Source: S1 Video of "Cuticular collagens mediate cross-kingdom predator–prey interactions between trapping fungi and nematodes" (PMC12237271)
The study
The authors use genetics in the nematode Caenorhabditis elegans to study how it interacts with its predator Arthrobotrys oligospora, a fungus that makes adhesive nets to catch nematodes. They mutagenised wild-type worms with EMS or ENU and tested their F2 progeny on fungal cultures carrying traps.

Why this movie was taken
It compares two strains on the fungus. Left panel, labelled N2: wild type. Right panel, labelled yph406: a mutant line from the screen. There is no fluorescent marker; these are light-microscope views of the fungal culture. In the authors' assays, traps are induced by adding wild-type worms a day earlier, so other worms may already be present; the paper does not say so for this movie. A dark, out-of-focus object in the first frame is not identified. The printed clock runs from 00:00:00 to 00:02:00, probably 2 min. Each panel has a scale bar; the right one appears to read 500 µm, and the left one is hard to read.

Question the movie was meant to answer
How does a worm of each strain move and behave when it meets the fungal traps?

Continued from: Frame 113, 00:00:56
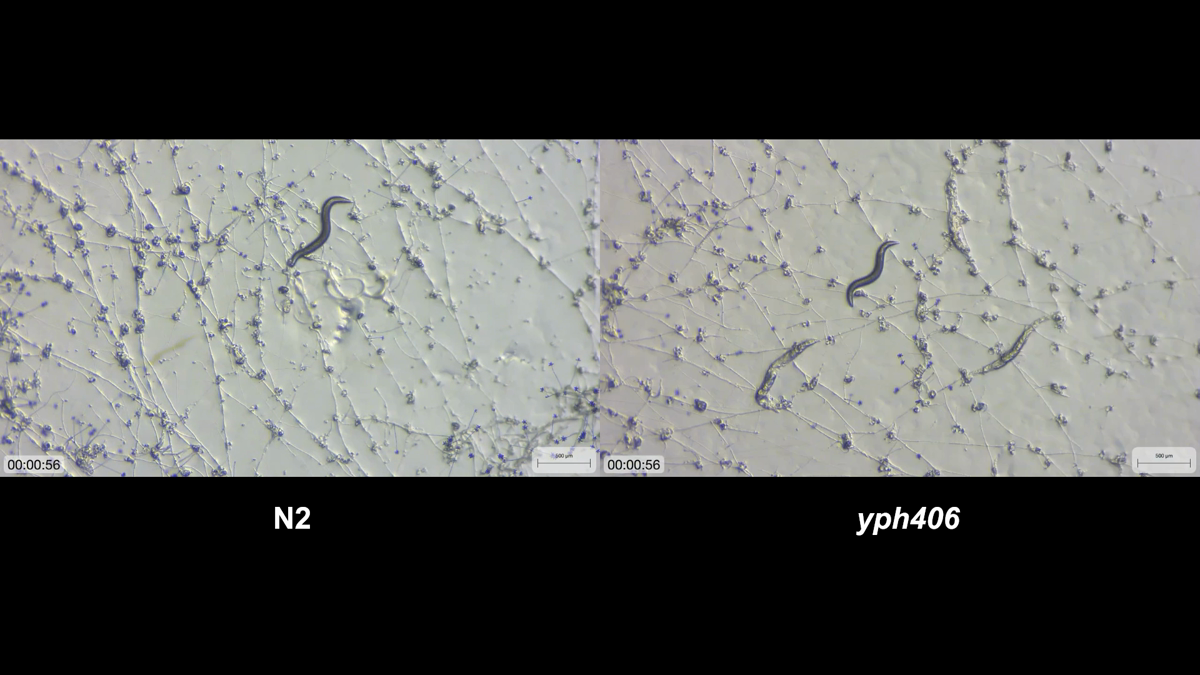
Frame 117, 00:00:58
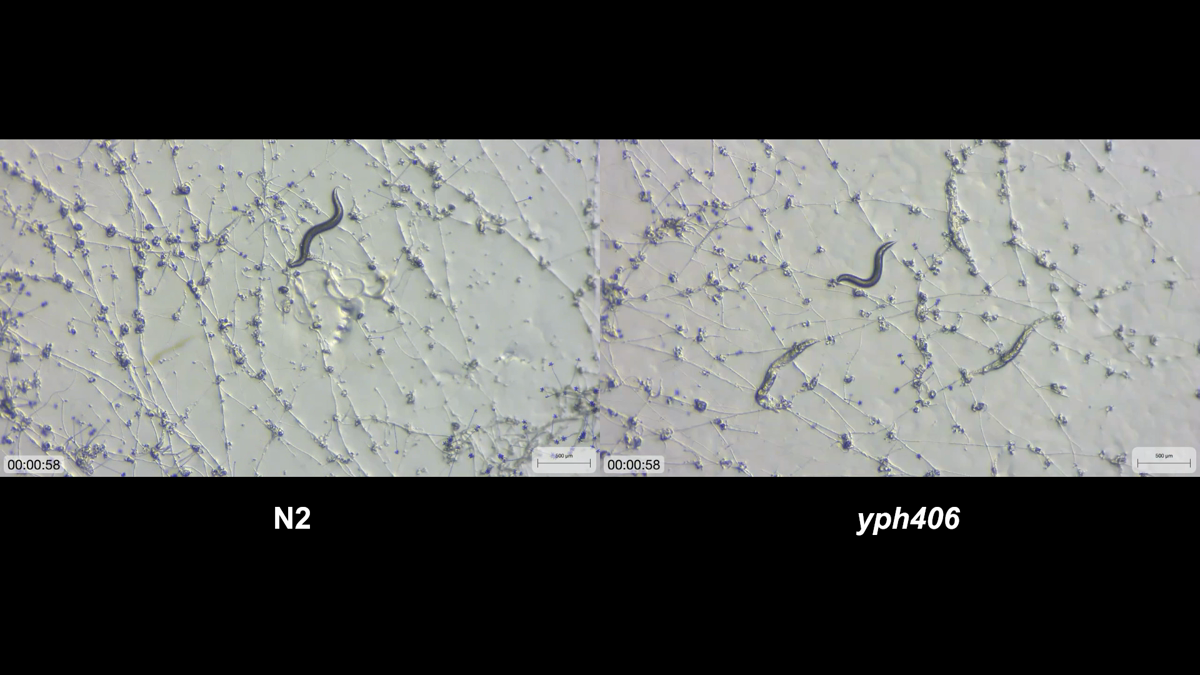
The mutant frees its head from the last net by steering it aside. Until 57 s the body slips backward and its blunt head swings out from alongside the net. By 58 s the worm has moved forward again, and the head tip, about a third of a body length from where it was, lies beside the next net cluster, with no visible tether or kink. A firm head bond at the first net is therefore unlikely, weakening the suspicion I kept open at 56 s. The flank behind the head still lies against or just beside that net, so contact there remains possible. This fits a very short reversal followed by a head turn, probably sensory redirection after touching the net, though ordinary local searching would look similar.

In wild type, the head stays at the same net while the tail unhooks and swings the other way. The anchor has now outlasted about ten seconds of muscle effort, further favouring adhesion over a pause. The two strains are starting to diverge, but one worm each cannot establish a strain difference.

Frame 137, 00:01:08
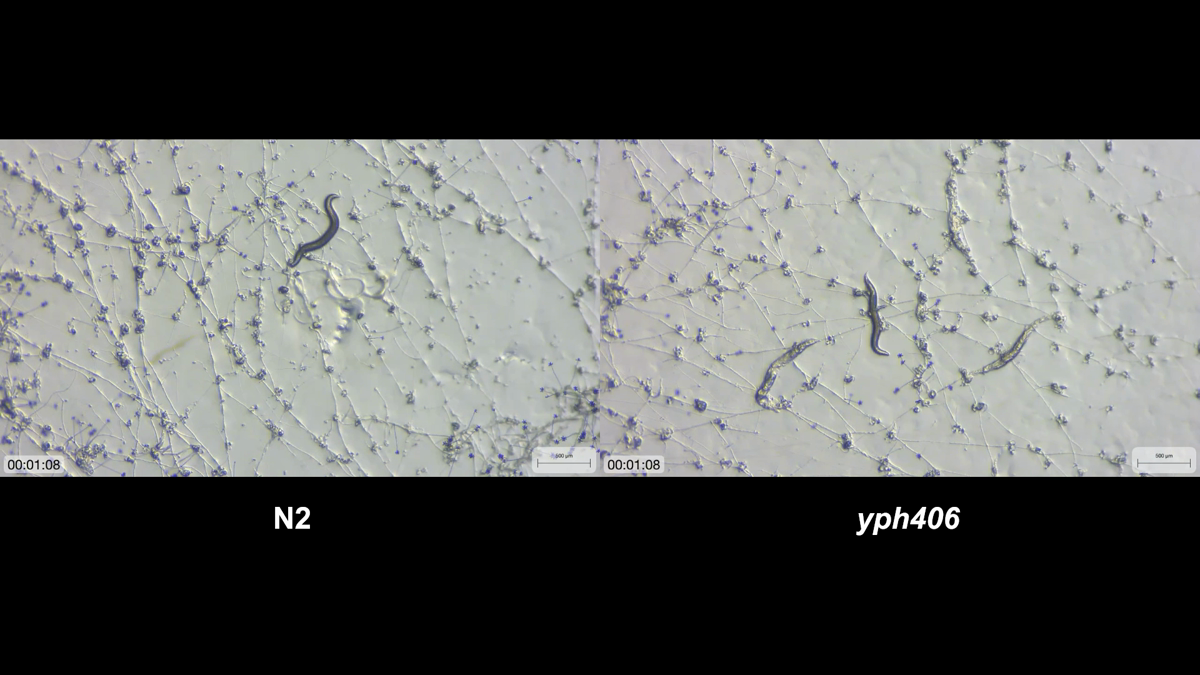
The two worms' fates diverge further: the mutant crawls through several nets while wild type stays pinned. From 58 to 60 s the mutant makes a short reversal, its tail sliding back as its head withdraws from the net it had reached, and by 61 s it is crawling forward on a new heading. Contact may have prompted this turn. It nearly stalls at 62–64 s with its head at a net-bearing hypha, then pushes over it, and by 68 s both head and tail have moved on by about half a body length or more. The net beside its flank did not stop it, so any bond was too weak to hold against normal crawling. This could reflect an altered cuticle surface, but lucky contact is not excluded, and its midbody now lies against fresh nets.

The wild-type worm's head has stayed fixed for about 20 s. Throughout this stretch bends run from the tail toward the trapped head and the body stays drawn out, the pattern of a worm trying to back away, yet the head does not follow. Capture is now the likeliest reading, with muscles still strong and no sign of paralysis.

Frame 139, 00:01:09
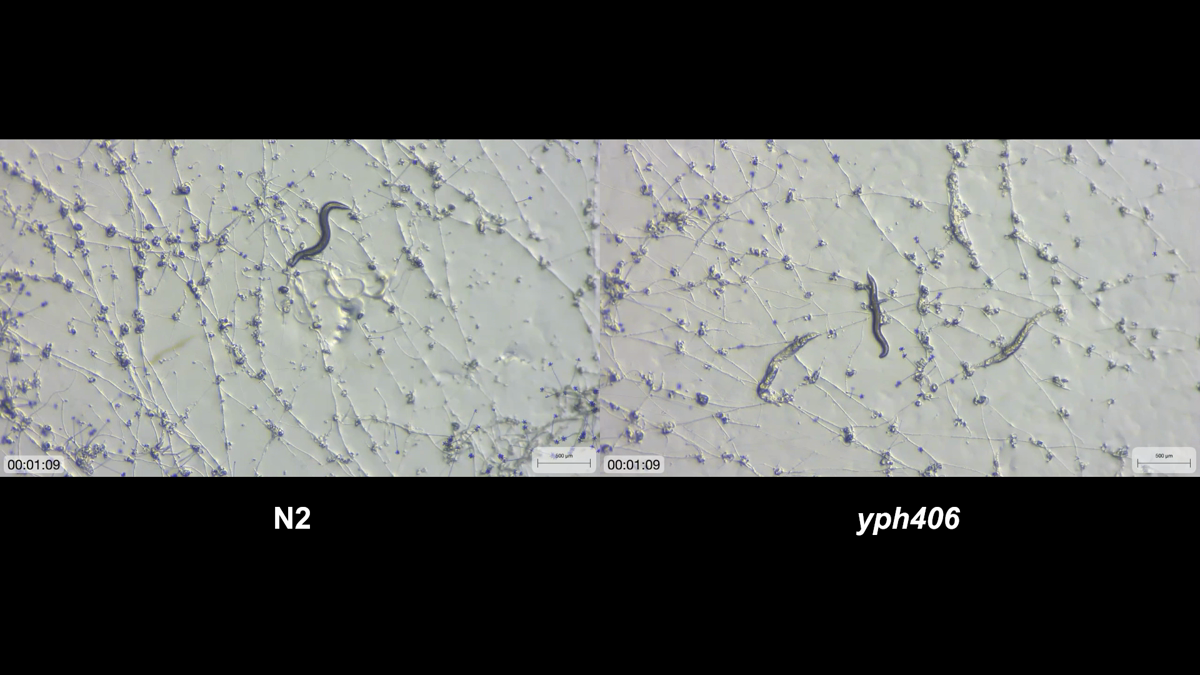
The mutant seems to keep pressing forward past the nets along its flank, though this second brings only a small gain. Measured against those nets, because the field has shifted, its head swings from one side to the other and reaches about a tenth of a body length farther into a gap. The tapered tail follows by only a few percent, so part of the gain is the anterior body straightening. The flank nets are not visibly carried along in this second. This argues against a strong bond pulling on them, but a weak bond or a hold on the midbody remains possible until the whole body moves on.

In wild type, the head stays at its net while the tail reverses its hook and the bend in the midbody flattens and shifts toward the head. Dorsal and ventral muscles are still alternating in a backing pattern, yet the worm gains no ground, which extends the likely capture to about 21 s with no sign of paralysis.

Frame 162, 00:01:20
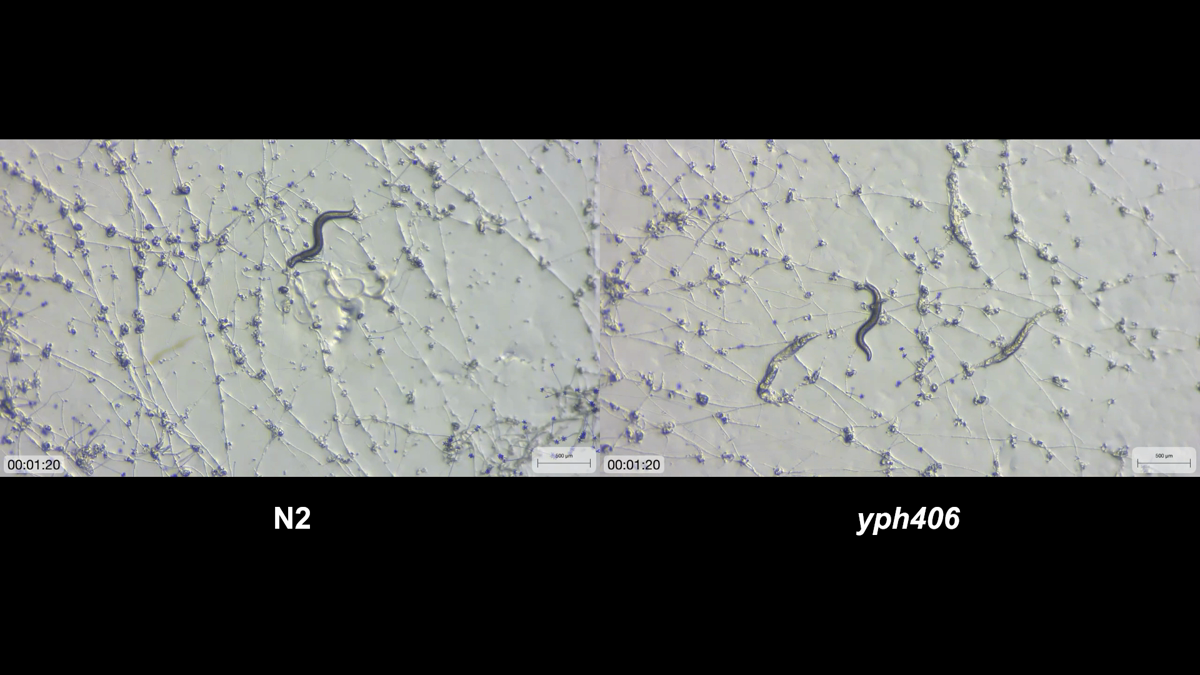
The mutant slides through the same nets in both directions, the clearest sign so far that they do not hold it. From 69 to 74 s it reverses by about half a body length, drawing its midbody and flank back out until its head tip lies beside the net cluster. It turns its head by 75 s, then crawls forward through the cluster again, and by 80 s its tail is roughly a tenth of a body length ahead of where it began. One small net beside the flank is left shifted by about 30–40 µm while its neighbours stay put, so the worm does push or tug on the network, but nothing checks its crawling. Poor bonding by an altered cuticle surface would fit, but actual adhesive contact is unproven. The head was in a gap when it reversed, so nose touch is a less likely trigger than body touch or spontaneous searching.

The wild-type worm's head has now stayed fixed for about 32 s. Backing bends continue until about 77 s, then the worm switches, and bends run from the head backward again, as if it now pushes forward into the trap. By 80 s its tail tip reaches other nets, risking a second bond. Its bends remain strong, with no sign of paralysis.

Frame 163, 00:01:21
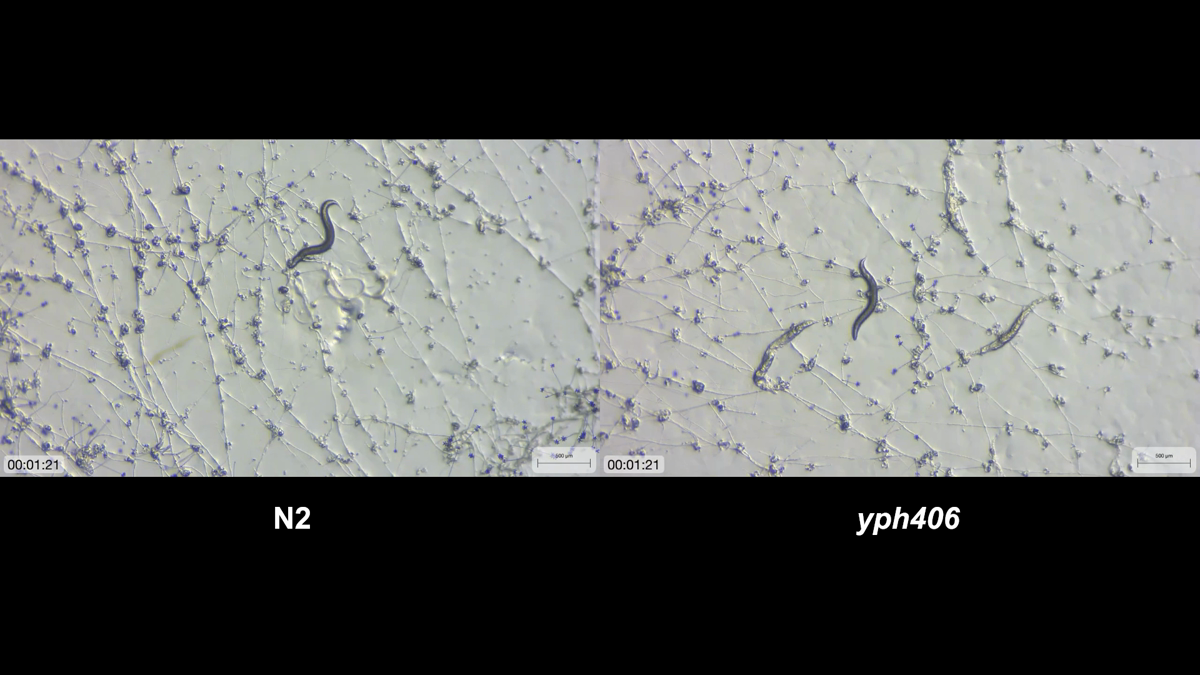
The mutant appears to start another reversal. Measured against the nets, because the field has shifted, its tapered tail and blunt head both move tailward by roughly a tenth of its body length, and the head also swings sideways over open agar. Because both ends shift the same way, backward sliding fits better than local bending alone. The tail slides past one net and the midbody moves between others, none of them visibly dragged, so again no bond resists its muscles. With its head in a gap, nose contact with a net is not evident; body touch or a spontaneous reversal is likelier, and one second cannot separate them.

In wild type, the head stays at its net while the tail, which had reached other nets at 80 s, pulls back and hooks the other way. No firm second bond formed there. The first hold has now lasted about 33 s, and the bends still run from head to tail, pushing forward without progress, so exhaustion or paralysis is still not evident.

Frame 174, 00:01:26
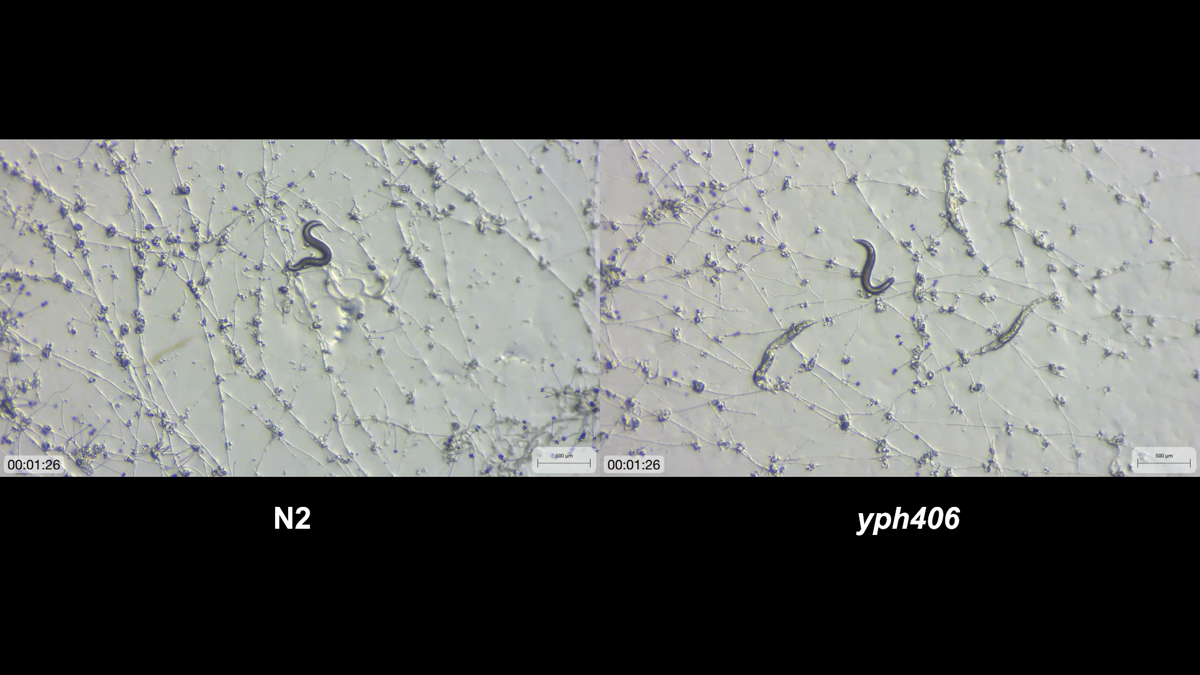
The mutant confirms the reversal suspected at 81 s, then begins to turn away. Its tapered tail leads as the body backs up by roughly a third of a body length until about 84 s, and its head is drawn back out from among the nets. The tail then almost stops, and by 86 s the head swings into a sharp hook beside a net cluster. This resembles the reversal-and-turn sequence *C. elegans* uses to change course, although an omega turn is not complete. The nets do not check this sliding, so any contact again fails to hold, but the hooked anterior now lies against or near a fresh cluster.

In wild type, the head has stayed anchored for about 38 s. Bends form near it and travel toward the free end, which tapers to a fine point like a tail, so the worm is generating forward-crawling waves that push it into the trap: its body bunches up toward the net without getting past it. Forward drive at a caught head cannot free the worm and may press more cuticle onto the adhesive. Deep bending continues, arguing against paralysis.

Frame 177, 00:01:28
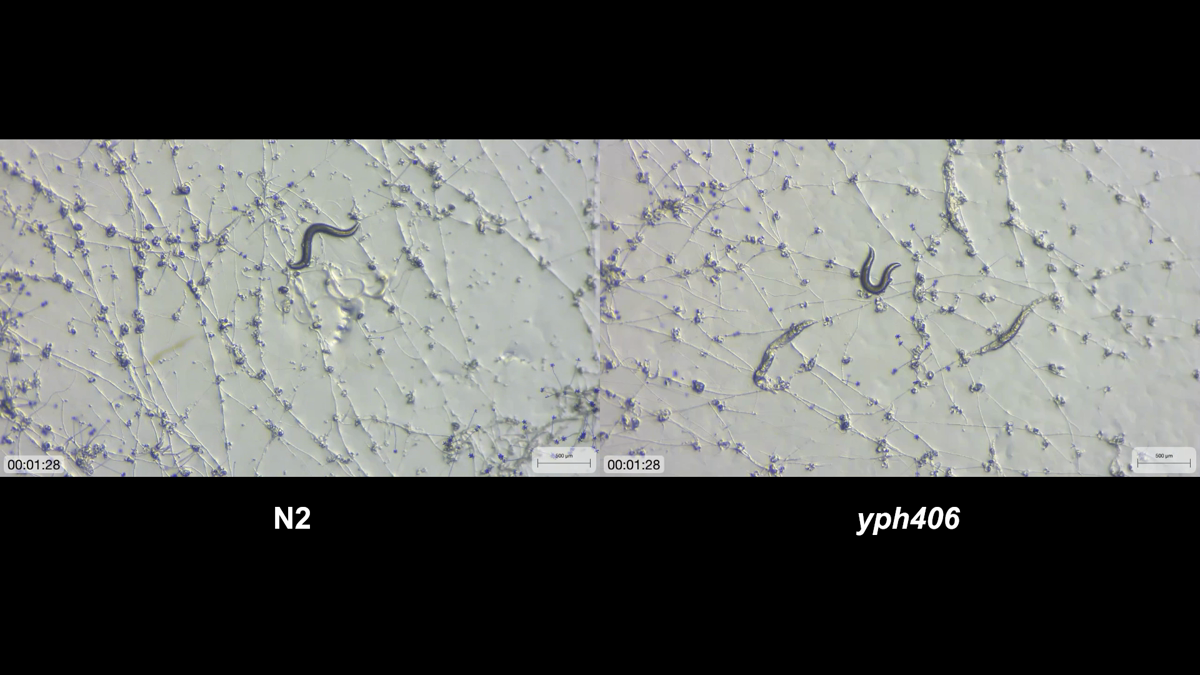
The mutant ends its reversal and starts forward again through a deep turn. Its posture barely changes until 87 s. By 88 s the body has slid around its U-shaped bend by roughly a fifth of its length, with the blunt head climbing away from the bend while the tapered tail unhooks and is drawn in after it. Head-first advance along a tight curve is how a reversal becomes a new course, although head and tail have not crossed as in a full omega turn. The head moves past a small fungal projection that now lies against its flank, and the bend still rests on or beside the net cluster. Neither visibly stops the body from sliding, which again argues against a strong bond.

In wild type, the anchored head has not come away after about 40 s, and the worm changes tactics again: bends now run from tail to head, and the body, bunched against the net a moment ago, is drawn out as the tail sweeps from its hook to almost full stretch. This looks like a fresh attempt to back out. The tail tip again comes close to other nets, where a second bond could form. Such a wide swing shows the muscles are still strong.

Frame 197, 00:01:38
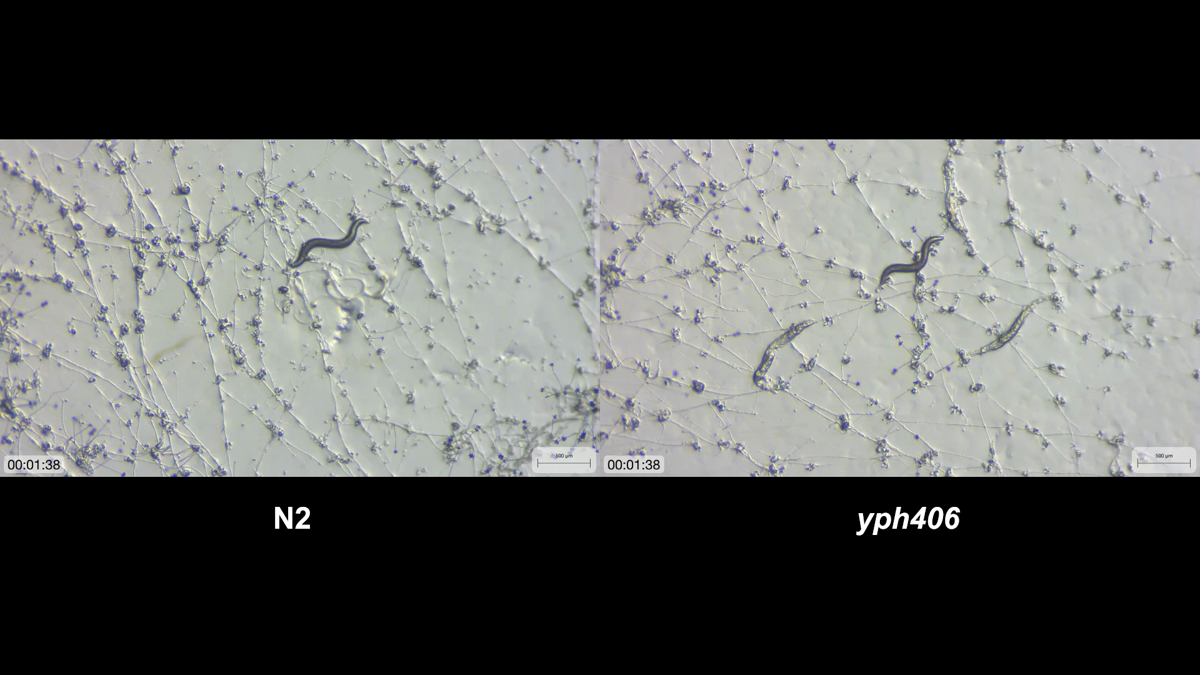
The mutant meets another net-bearing strand, hesitates, then crawls across it, again without lasting capture. From 88 to 91 s it completes the exit from its turn: the tapered tail is drawn around the bend as the head reaches the strand. It then nearly stalls until about 96 s. Its head swings from side to side at the nets and its body slips back by about a tenth of its length at 94–95 s, while its tail stays beside the previous cluster. Touch-driven hesitation, local searching or a weak, brief bond could all explain this. By 98 s the body has advanced by roughly a quarter to a third of its length, the tail is clear of that cluster and the anterior has crossed the strand. A fine strand is left stretched between two of the nets the tail had lain on, so the fungus was tugged or disturbed, but any bond failed under ordinary crawling force. The flank still lies on nets, and the head is now close to the net-studded probable carcass.

The wild-type worm's head has stayed anchored for about 50 s. Backing bends run toward it for the whole interval with the body pulled out straight, while the tail keeps swinging past nearby nets without a second bond holding. The continued bending shows it is not paralysed.

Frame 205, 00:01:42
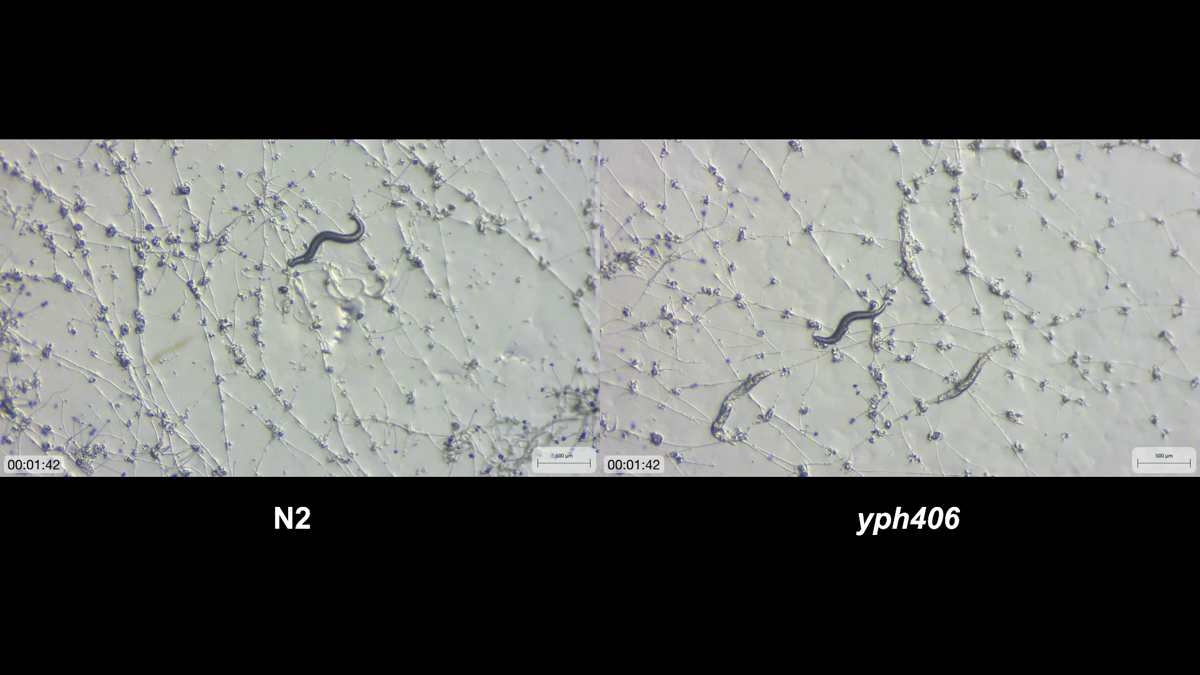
The mutant appears to meet the probable carcass and then back away from it. From 98 to about 100 s its anterior straightens and reaches forward until its head tip is against, or very nearly against, the end of the net-studded body. The head hooks away at 101 s, and by 102 s the whole worm has slid back by roughly 40% of its length, recrossing the strand it had just passed. Touch at the nose, or a chemical cue from prey or fungus, could trigger this reversal. The end that touched can be followed back to the one that led the worm out of its turn at 88 s, so it is very probably the head. No net or carcass is visibly dragged, and any bond failed within a second or two.

In wild type, the head has stayed anchored for about 54 s while backing bends continue and the tail straightens and hooks again. At 102 s the tail tip comes to rest on or against a neighbouring net. Active muscles still do not release the head, and a second contact is now possible.

